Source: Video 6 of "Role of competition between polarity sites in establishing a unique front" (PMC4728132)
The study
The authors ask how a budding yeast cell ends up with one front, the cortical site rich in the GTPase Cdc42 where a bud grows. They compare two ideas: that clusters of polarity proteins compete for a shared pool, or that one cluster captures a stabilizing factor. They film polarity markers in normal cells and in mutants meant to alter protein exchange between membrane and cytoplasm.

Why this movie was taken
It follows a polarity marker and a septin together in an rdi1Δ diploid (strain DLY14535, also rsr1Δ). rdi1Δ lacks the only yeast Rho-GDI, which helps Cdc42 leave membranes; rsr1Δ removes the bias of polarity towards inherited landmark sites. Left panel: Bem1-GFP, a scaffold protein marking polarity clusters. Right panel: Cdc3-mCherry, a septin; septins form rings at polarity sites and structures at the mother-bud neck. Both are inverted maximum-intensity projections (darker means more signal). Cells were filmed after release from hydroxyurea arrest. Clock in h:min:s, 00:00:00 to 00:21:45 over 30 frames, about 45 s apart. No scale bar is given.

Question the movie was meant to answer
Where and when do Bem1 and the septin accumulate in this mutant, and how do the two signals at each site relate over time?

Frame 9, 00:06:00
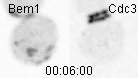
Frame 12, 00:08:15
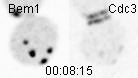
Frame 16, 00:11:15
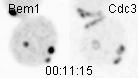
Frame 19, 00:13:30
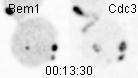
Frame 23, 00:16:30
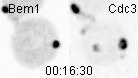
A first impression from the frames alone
Bem1 at a small site recovers as its septin ring closes and falls as the ring becomes an arc. Seen: Bem1 weakens by 00:10:30, recovers by 00:11:15-00:12:00 just as a round Cdc3 ring is resolved around it, then falls through 00:12:45-00:13:30 as the ring becomes uneven and C-shaped. This small site also outlives the much stronger central cluster, which had only a Cdc3 speck. Inference: a closed septin ring might briefly corral Bem1-Cdc42, with the site failing once the ring breaks. Alternatives are that recovery reflects Bem1 freed by the vanishing central cluster (gone at 00:10:30), or that ring shape simply follows Cdc42 activity. The notes treat septins mainly as a lagging or inhibitory partner, so a transient stabilizing phase is a different reading.

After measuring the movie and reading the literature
Losing polarity site briefly recovers before vanishing
In one yeast cell, one of three losing would-be bud sites dims, brightens again for about two minutes and then fades while its septin remains; why it brightens cannot be told from this movie.

The tests that would settle the first reader's idea cannot be done here: no septin perturbation, no finer sampling, and only one rebounding loser. Those that could be run did not support it.

In this rdi1Δ cell four Bem1 clusters coexist long enough for septins to gather at losers as well as the winner. One of the three losers dims from about 3,000 to 2,000, returns to 3,300, then fades over frames 17-22. The dip and return hold at every aperture and with a different background, while the whole-cell mean stays steady. The cell rotates just then, so some contribution from movement remains possible. The other two losers do not rebound, nor do two losers in Video 1, one in Video 4 or one in Fig 7A cell 1.

The ring part is weaker. A hollow septin ring is measurable in one of ten frames; later the structure is a filled bar or lopsided cap, and two scores could not tell closed from open. Bem1 begins to fall before the shape clearly changes, and septin grows as Bem1 disappears. The lower loser held more septin than the fourth in every frame from 12 to 21 and still lost its Bem1. Septin therefore did not protect either of these two sites.

I first favoured Bem1 freed by the dying central cluster. Timing counts against it: most central Bem1 was lost while the fourth site was also falling, and the lower site lost Bem1 while the fourth gained. That idea is now a minor rival. What remains is a brief fluctuation of unassigned cause. Bem1 clusters do drop and return with almost no septin in Video 4 and with no competitor in Video 1, though these are winners in RDI1 cells; the paper attributes such behaviour to negative feedback, untested in this movie.

The strongest rival is published. Okada and colleagues proposed that a septin cap suppresses Cdc42 and an opening hole relieves it, and noted intermittent opening. Here the hollow frame falls at the rebound, and hollowness correlates with Bem1 (0.75, ten autocorrelated frames), with no lead. Video 4's one hollow frame also falls at a Bem1 return, and septin drops just before; yet Bem1 is high there with filled septin too, and the correlation is 0.24.

The paper prints this cell in Fig 7A and says septins do not prevent loss. Only the brief rebound, at one site, is unmentioned.

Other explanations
1. Septin cap inhibits, hole relieves (Okada model). For: septin arrives during the dip (514 to 1643), hollow frame at the rebound, filled later; Video 4 also has its one hollow frame (27) as Bem1 returns. Against: 1 hollow frame per site, no lead, Bem1 high with filled septin in Video 4 frames 21-22 and 28-29, overall correlation there 0.24. About 18%.
2. Measurement effect of rotation, z sampling or deconvolution on a face-on spot. For: rotation at the rebound. Against: two-frame dip, all apertures. About 12%.
3. Bem1 freed by the central cluster. For: lower site stops falling at frames 16-19 (1837, 1733, 1653, 1433) and the clipped right site steps up (4581 to 5316). Against: wrong timing as above; lower site loses most (2799 to 1837) in the very interval the fourth gains. About 6%.
4. Closed ring corrals Bem1 (first reader). For: overlap in time. Against: opening not measurable, decline starts first, septin grows while Bem1 falls, septin-rich lower site lost. About 4%.

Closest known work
PMC3730058 (Okada 2013, opened), nearest: Cdc42-GTP falls as a septin cap gathers; a hole relieves inhibition; it mentions unstable, intermittent ring opening in some cells. Same: order of septin arrival, dip, hollow ring, recovery. Differs: not a losing cluster in rdi1Δ, Cdc42-GTP rather than Bem1. Left as new: one rebound at one losing site.
PMC4728132 (source, opened): same cell, septin rings on losers that still lose; rebound not mentioned.
PMC8116050 (opened): competition can still leave one winner in cdc12-6 septin mutants, so a functional septin ring is not required for competition; no ring-shape data.
PMC12623784, PMC10617600, PMC3840788: abstracts only.

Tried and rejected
Ring completeness by template fit and angular profile: rejected, scored visibly lopsided frames as covered. Lead-lag of frame changes: -0.15 and -0.13; hollowness lead-lag gave no direction. Bem1 with Cdc3 amount: -0.64, 11 autocorrelated frames. Mass balance: impossible, clusters clipped. Central-cluster release as main cause: dropped after the timing check. Tracks that jumped to neighbours after a cluster vanished: unused. Video 7 fluctuations: clipped. Video 4 sums at frames 11-14 include arrows: discarded. Not possible here: septin mutant or ring cutting, finer time sampling.

